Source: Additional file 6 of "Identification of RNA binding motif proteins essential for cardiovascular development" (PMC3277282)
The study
Rbm24, a predicted RNA-binding protein, is expressed in the developing mouse heart. Zebrafish have two orthologs, rbm24a and rbm24b. The authors inject antisense morpholinos into 1-2 cell embryos to reduce expression of one or the other, and examine the heart and blood vessels over the following days.

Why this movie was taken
It is one of a set of time-lapse videos of live uninjected, rbm24a morpholino and rbm24b morpholino embryos at 48, 72 and 96 hours post fertilization (hpf). This one is a single embryo injected with rbm24a morpholino (from the text, most likely the translation-blocking one, 5 ng), in lateral view at 72 hpf. The matching uninjected embryo is in a separate movie. Single panel, greyscale transmitted light, no fluorescent marker; dark patches need not be a signal. 15 frames; frame interval, playback speed and scale are not given, and no clock or scale bar is printed.

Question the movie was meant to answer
What are the shape and surroundings of the heart in this embryo, how does it move, and is any blood flow visible?

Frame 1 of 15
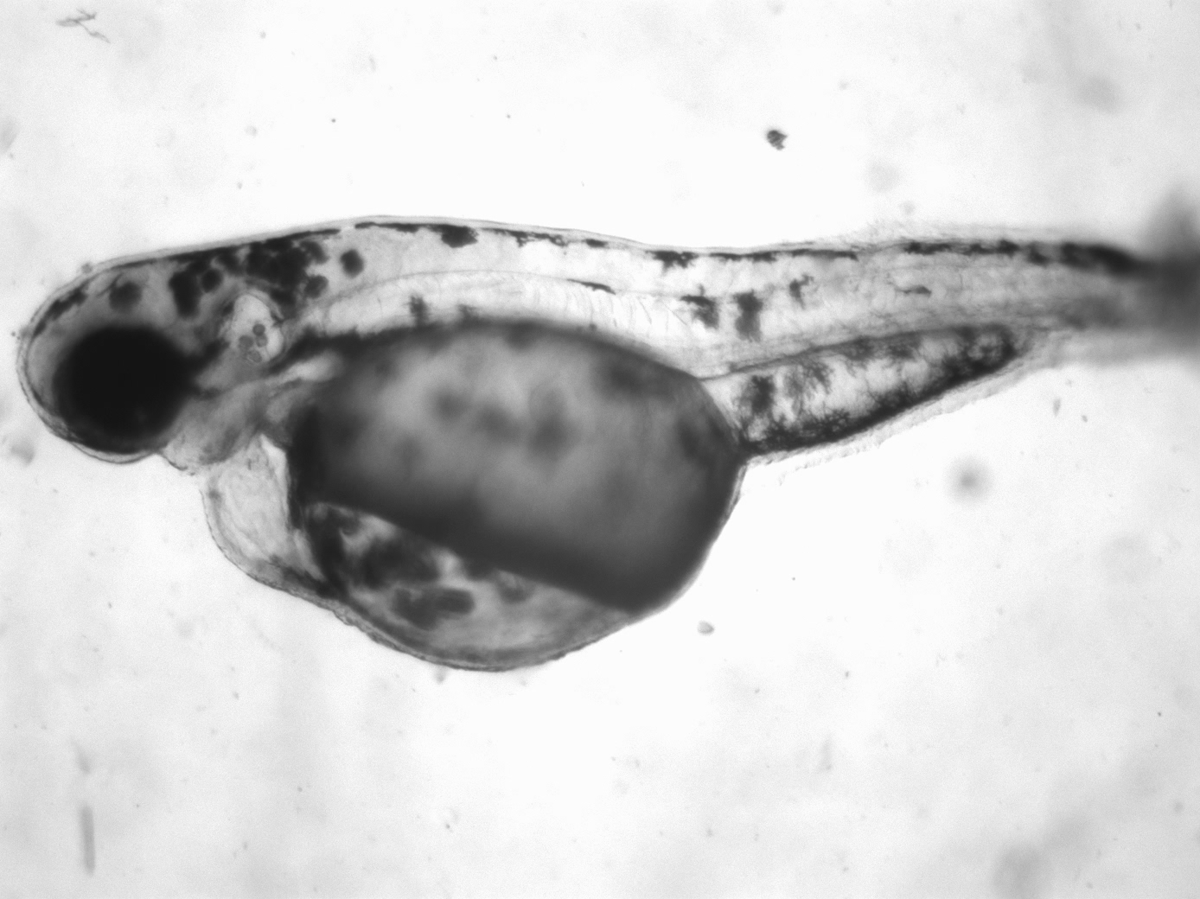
This is the heart and circulation of a live 3-day zebrafish embryo lying on its side, in which a morpholino was injected to reduce Rbm24a. By this age the heart normally has an atrium and a ventricle looped alongside each other beneath the pharynx. Blood crosses the yolk in the common cardinal veins, enters the atrium, and is driven by the ventricle into the aortic arches. Rbm24 is an RNA-binding protein; other work links it to muscle transcript processing, sarcomere assembly and contractility (PMC5359592), so its loss could weaken contraction. The movie tests whether this heart moves and propels blood.

Body patterning has largely proceeded: the eye is pigmented, the ear contains otoliths, and the notochord and yolk extension are formed. The pericardial sac, however, bulges between the jaw and yolk. A pale, thin-walled outline occupies much of it, running obliquely from beneath the jaw to the ventral front of the yolk, with a band of clear fluid between it and the sac wall. This is probably a distended heart lying as one straight body: no second chamber is looped beside it. Fluid also seems to separate the ventral skin from the yolk, suggesting oedema, as expected when circulation is poor. The dark patches there are probably melanophores, though pooled blood cannot be excluded. Embryos this small survive several days without circulation (PMC7554775), so a live body does not imply flow. One frame cannot show beating or flow.

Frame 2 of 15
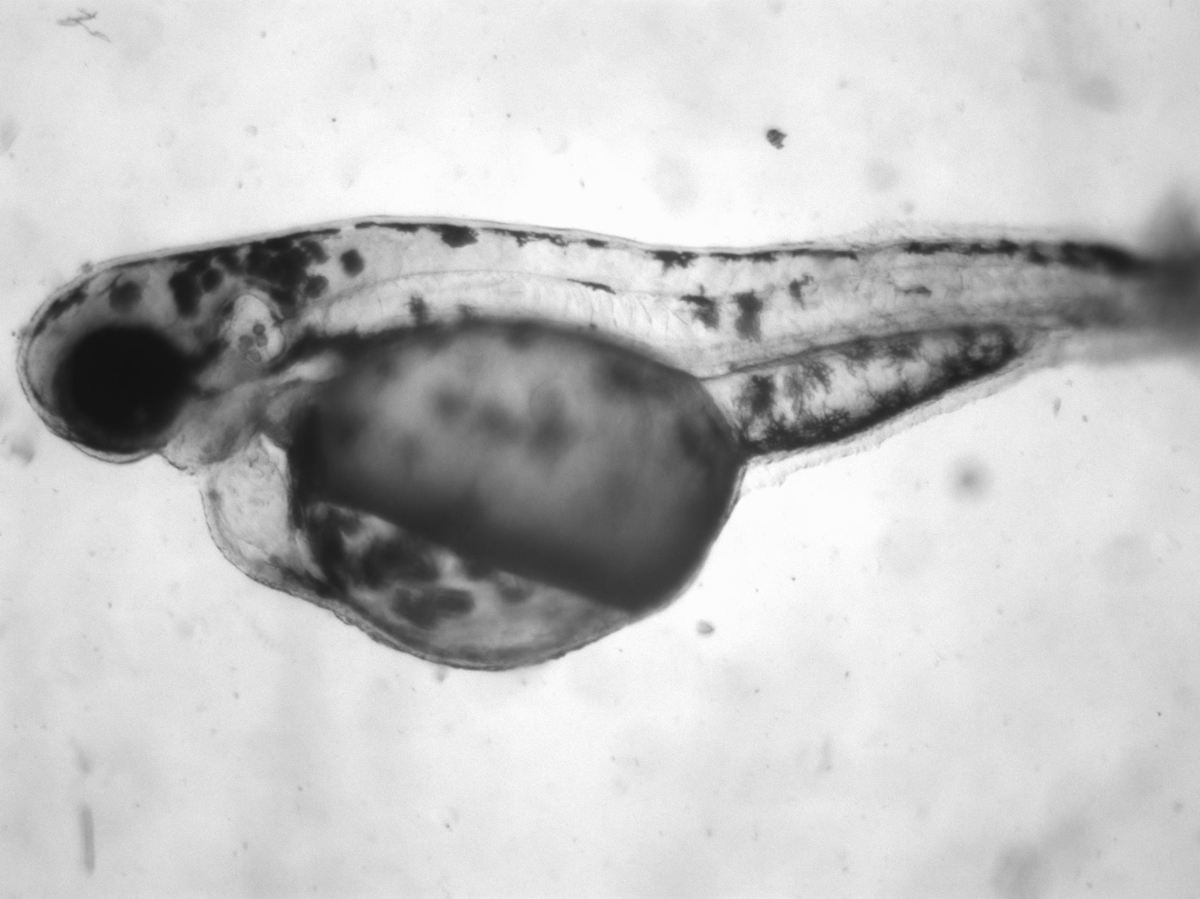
The heart is moving: between these two frames its outline widens. The lower wall, which ran as a straight slanting line well inside the pericardial sac, shifts toward the sac wall; the upper wall on the opposite side bulges toward the yolk; and dark flecks appear across the middle. The jaw, head pigment and sac wall stay in place, so this is a change in the heart and not a shift of the embryo. Filling or relaxation of a thin-walled chamber is the likeliest reading, but one step does not yet show a repeating beat. A 3-day zebrafish heart normally beats two to three times a second, so with an unknown frame interval the frames may catch any phase of it.

The dark patches over the ventral yolk keep their shapes and positions. This fits melanophores and argues against a moving stream of blood, although stagnant pooled blood would also stay put. No travelling blood cells can be made out over the yolk or along the trunk. The flecks within the heart could be folds of its wall or a few blood cells inside it. The trunk muscle does not twitch, probably because the embryo is anaesthetised. The slight darkening affects the background too, so it reflects illumination, not tissue filling with blood.

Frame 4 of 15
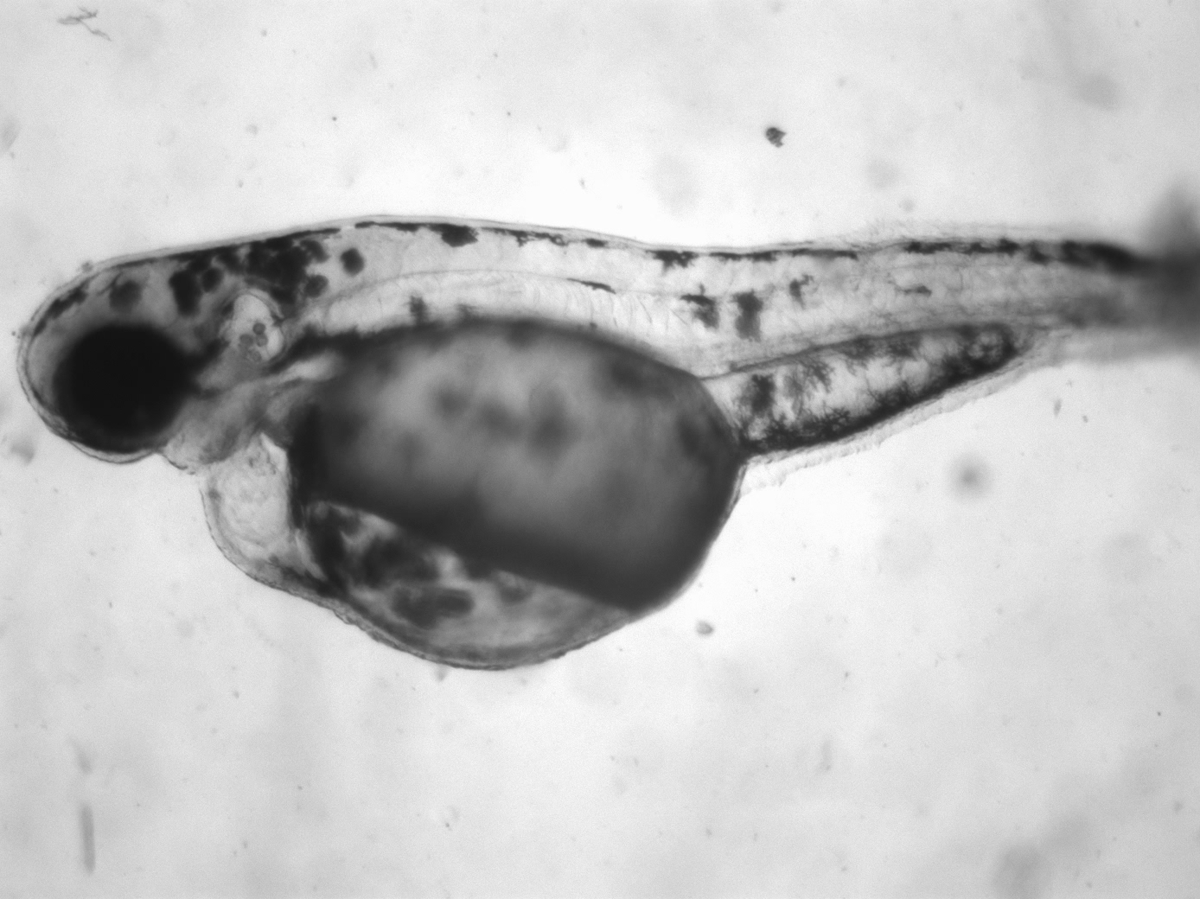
The heart contracts at its lower end: after staying wide for one more frame, its outline rounds off and the end nearest the ventral yolk draws up toward the jaw, leaving clear fluid beneath it and a curved lower wall. The upper wall facing the yolk becomes darker and beaded, probably because it folds as it shortens. The jaw, head pigment and sac wall hold their positions, so drift of the embryo does not explain this. The lower wall moves by only a few per cent of the heart's length. In a straight heart this end would be the venous, atrial one, so an atrial contraction is a reasonable guess, but no boundary between chambers is visible.

Movement does not establish pumping. No blood cells can be followed over the yolk or along the trunk, and the flecks inside the heart shift without forming a stream. The dark patches in the ventral yolk region still hold their places, as melanophores or static blood would. Myocardium may therefore be contracting without driving visible circulation, either because its stroke is weak or because few blood cells enter it. The sac stays distended, as expected of oedema, which changes far more slowly than a heartbeat.

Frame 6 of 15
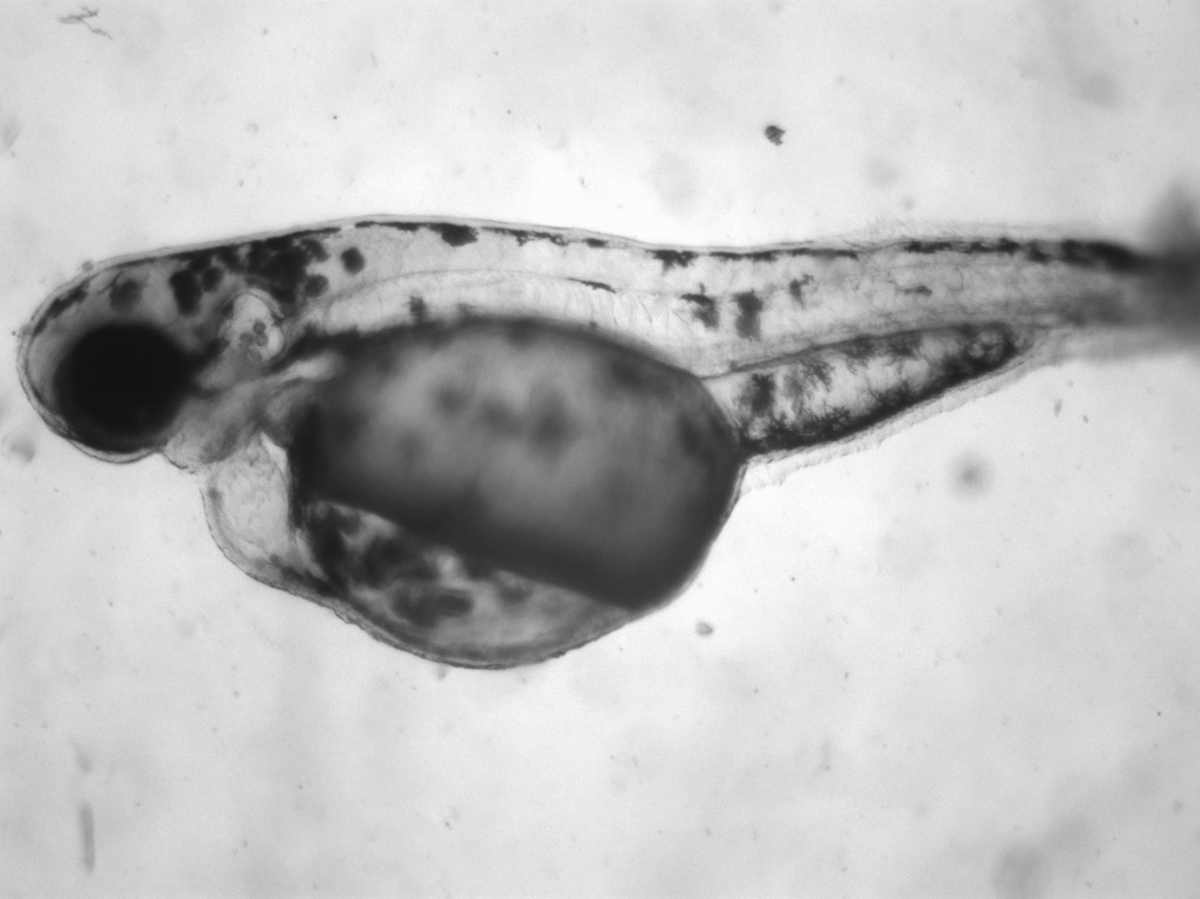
The heart passes through a further cycle of narrowing and widening. In the middle frame its outline becomes narrow and slanting, with clear fluid opening along both the sac side and the upper yolk side, closely repeating the shape it had at the start. One frame later it is wide again, pressed toward the yolk, as it was in the second frame. The jaw, head pigment and trunk do not move with it. A return first to one earlier shape and then to the other is what a heartbeat produces; drift or slow remodelling would not reverse in this way. The narrow, slanting shape is probably contraction and the wide one filling. The lower end had drawn up just before the whole outline narrowed, which would fit atrium before ventricle, but with so few samples per beat that order is uncertain.

Blood flow is still not visible. No dense column of red cells fills the heart as it changes shape, and none can be followed along the yolk or trunk. The dark ventral patches also keep their pattern. This embryo's myocardium therefore retains contractility, with little effective output or few circulating cells; the frames cannot separate these.

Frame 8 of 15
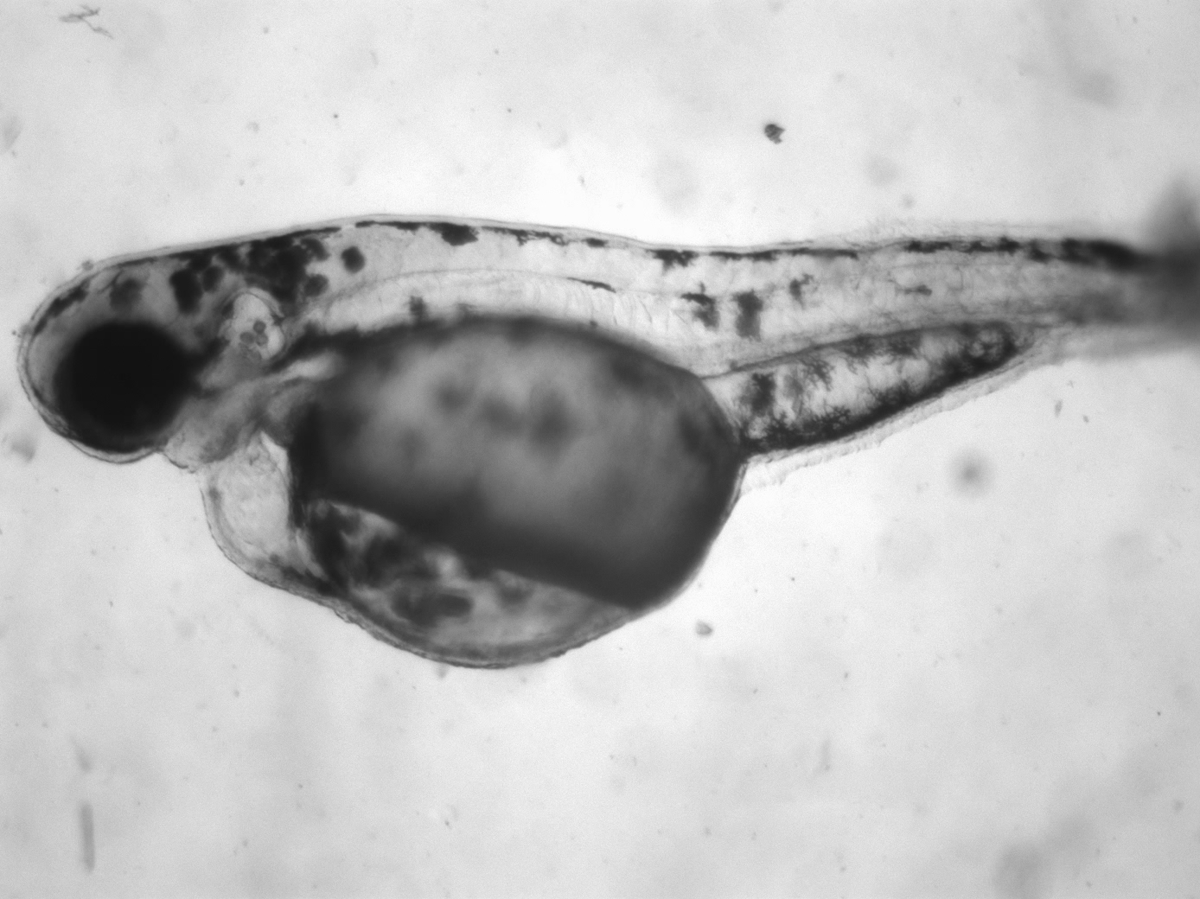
The heart stays in its wide phase over this interval: its outline remains broad from the sac side to the yolk, and only the small dark flecks inside it shift from frame to frame. The beat already seen has therefore not stopped being credible; these frames most likely fall in successive relaxed or filling phases. The flecks partly rearrange while the wall holds its shape, which suggests either fine folding of the wall or a few cells swirling within the chamber, but none can be followed from one frame to the next.

Circulation still gives no sign of moving. The dark patches beside the ventral yolk keep their individual outlines throughout, which flowing red cells would not do; they are probably melanophores, though stagnant blood remains possible. No stream of cells appears along the trunk. The persistently swollen sac fits fluid retention with poor cardiac output, and its pressure could in turn hinder filling, but these frames cannot show which came first.

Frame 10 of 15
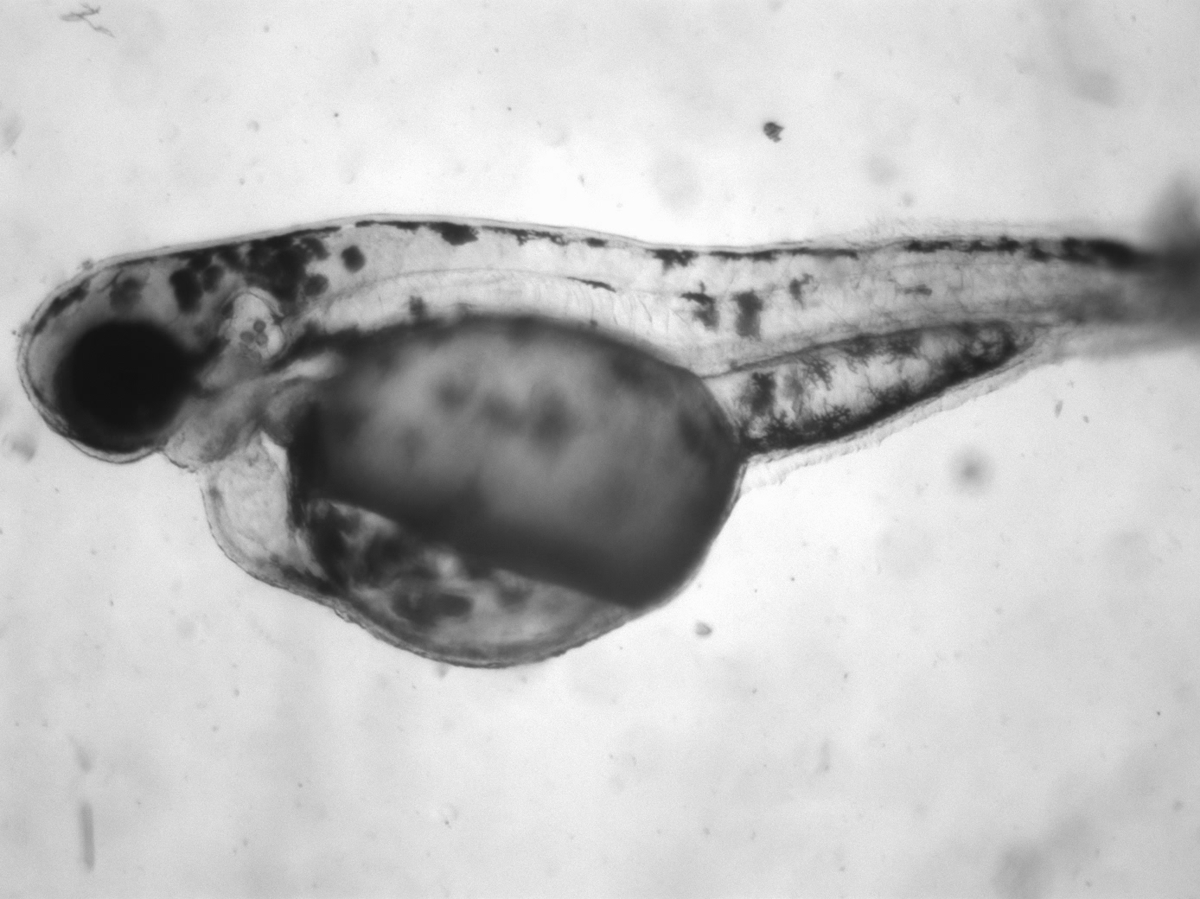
The heart contracts again. Partway through, its lower end rounds off and draws up toward the jaw, leaving clear fluid beneath it and a dark, beaded upper wall beside the yolk, just as in the earlier rounded phase. By the end the outline is less rounded and partly narrowed, between that shape and the slanting one. The head pigment, jaw and sac wall do not move with it. The same rounded shape has thus come back after five frames, which supports a repeating beat, although the unknown frame interval means several beats could have passed in between and no rate can be given.

Whatever the myocardium is doing, it still moves no visible blood. The dark patches over the ventral yolk keep their outlines, and no cells can be followed along the trunk. Because the heart is beating, excitation still reaches at least some muscle, and the deficit would lie in force, filling, outflow or the supply of blood cells. Weak sarcomeres after Rbm24a loss could explain low force, but this movie cannot test that.

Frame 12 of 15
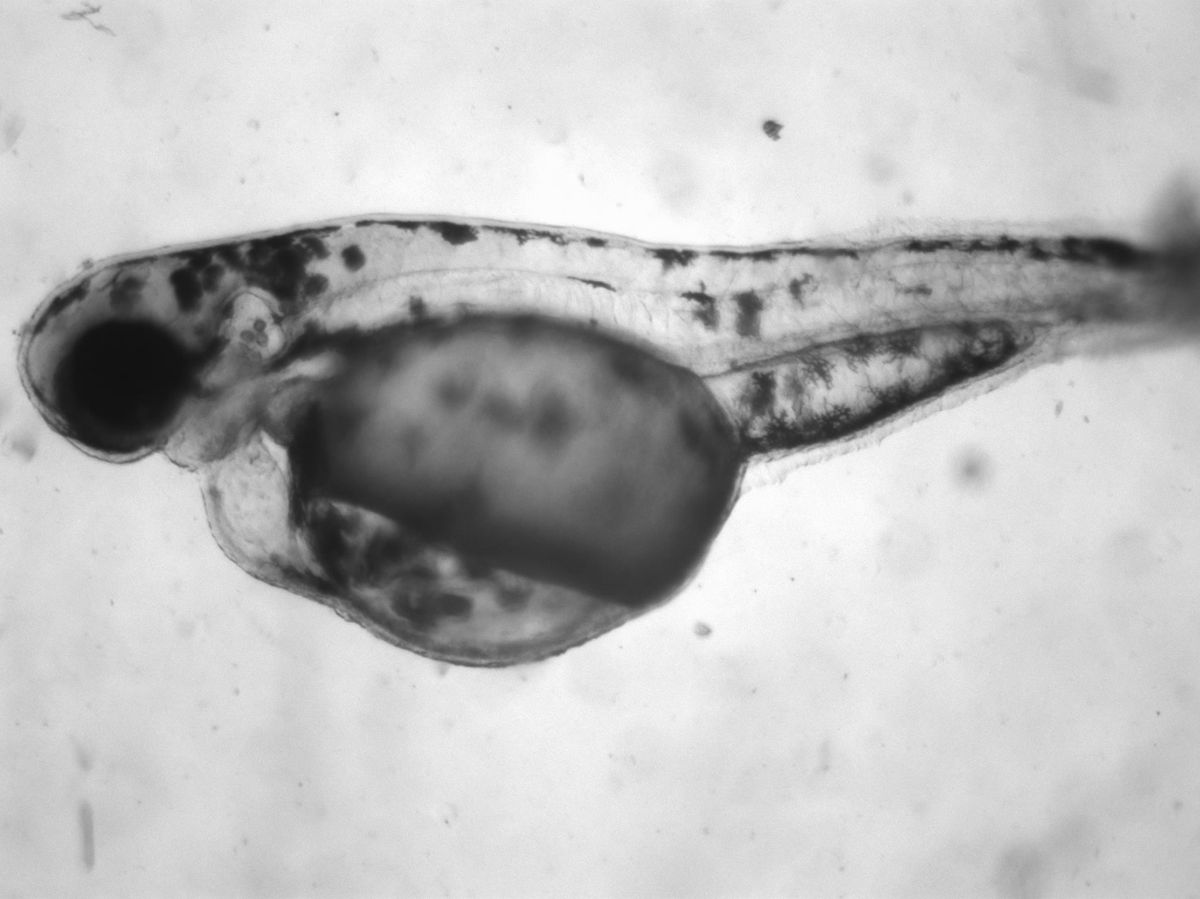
The heart relaxes back to its wide phase: from the partly narrowed outline at the start, its walls spread toward the sac and the yolk within one frame and then stay there, while dark flecks rearrange in the middle of the chamber. The head pigment, jaw and sac wall keep their positions. The heart has been found in this wide shape more often than in any other, as expected if it spends most of each cycle filled or relaxed. The wall excursions remain small compared with the size of the chamber, as might be expected of weak or overstretched myocardium.

Circulation remains undetected: no cells move along the trunk beneath the notochord, where the main axial vessels run, and the ventral dark patches stay fixed. In other zebrafish embryos, pericardial oedema follows heart failure from many causes, including complete loss of the heartbeat, so the swelling supports poor cardiac function without pointing specifically to Rbm24a or separating weak pumping from blocked flow.

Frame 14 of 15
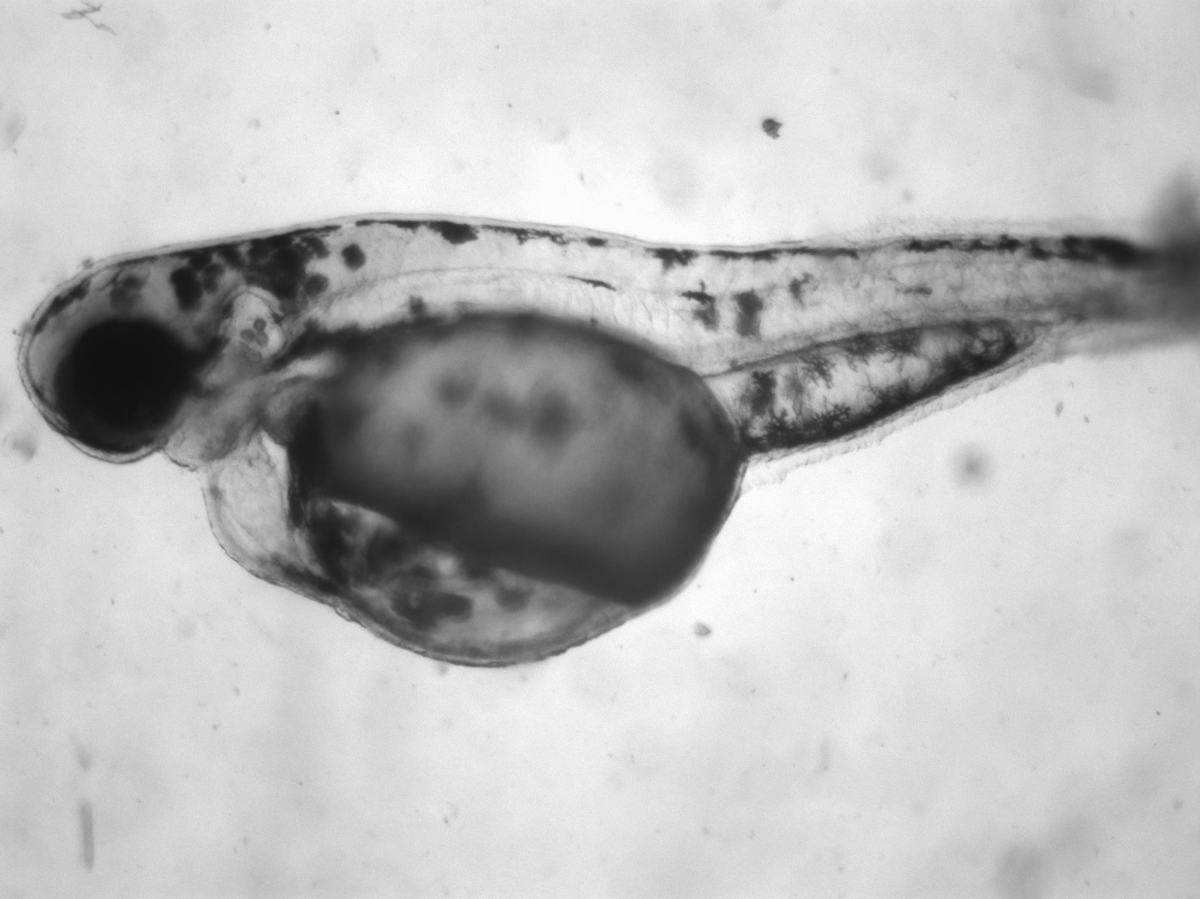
The heart narrows once more. It is still wide and flecked at first, then draws into the smooth, slanting outline seen in the first and fifth frames, with its lower wall running as a straight line from near the jaw toward the ventral yolk and clear fluid opening on both sides. The sac wall and head pigment do not follow it, so the myocardium itself has moved. A third appearance of this shape fits alternating contraction and relaxation and rules out gradual collapse or remodelling. The narrow shape is probably systole, since the outline is smallest then, although the movie has no independent marker of it. The straight slanting wall fits an unlooped heart held between its two attachments, but its chambers remain unresolved.

This movement still carries no visible blood: no cells run beneath the notochord, and the dark ventral patches stay fixed apart from a very slow shift with the body. Excitable muscle with little useful output remains the likeliest reading. Weak force, poor filling, blocked flow or scarce blood cells could each explain it.

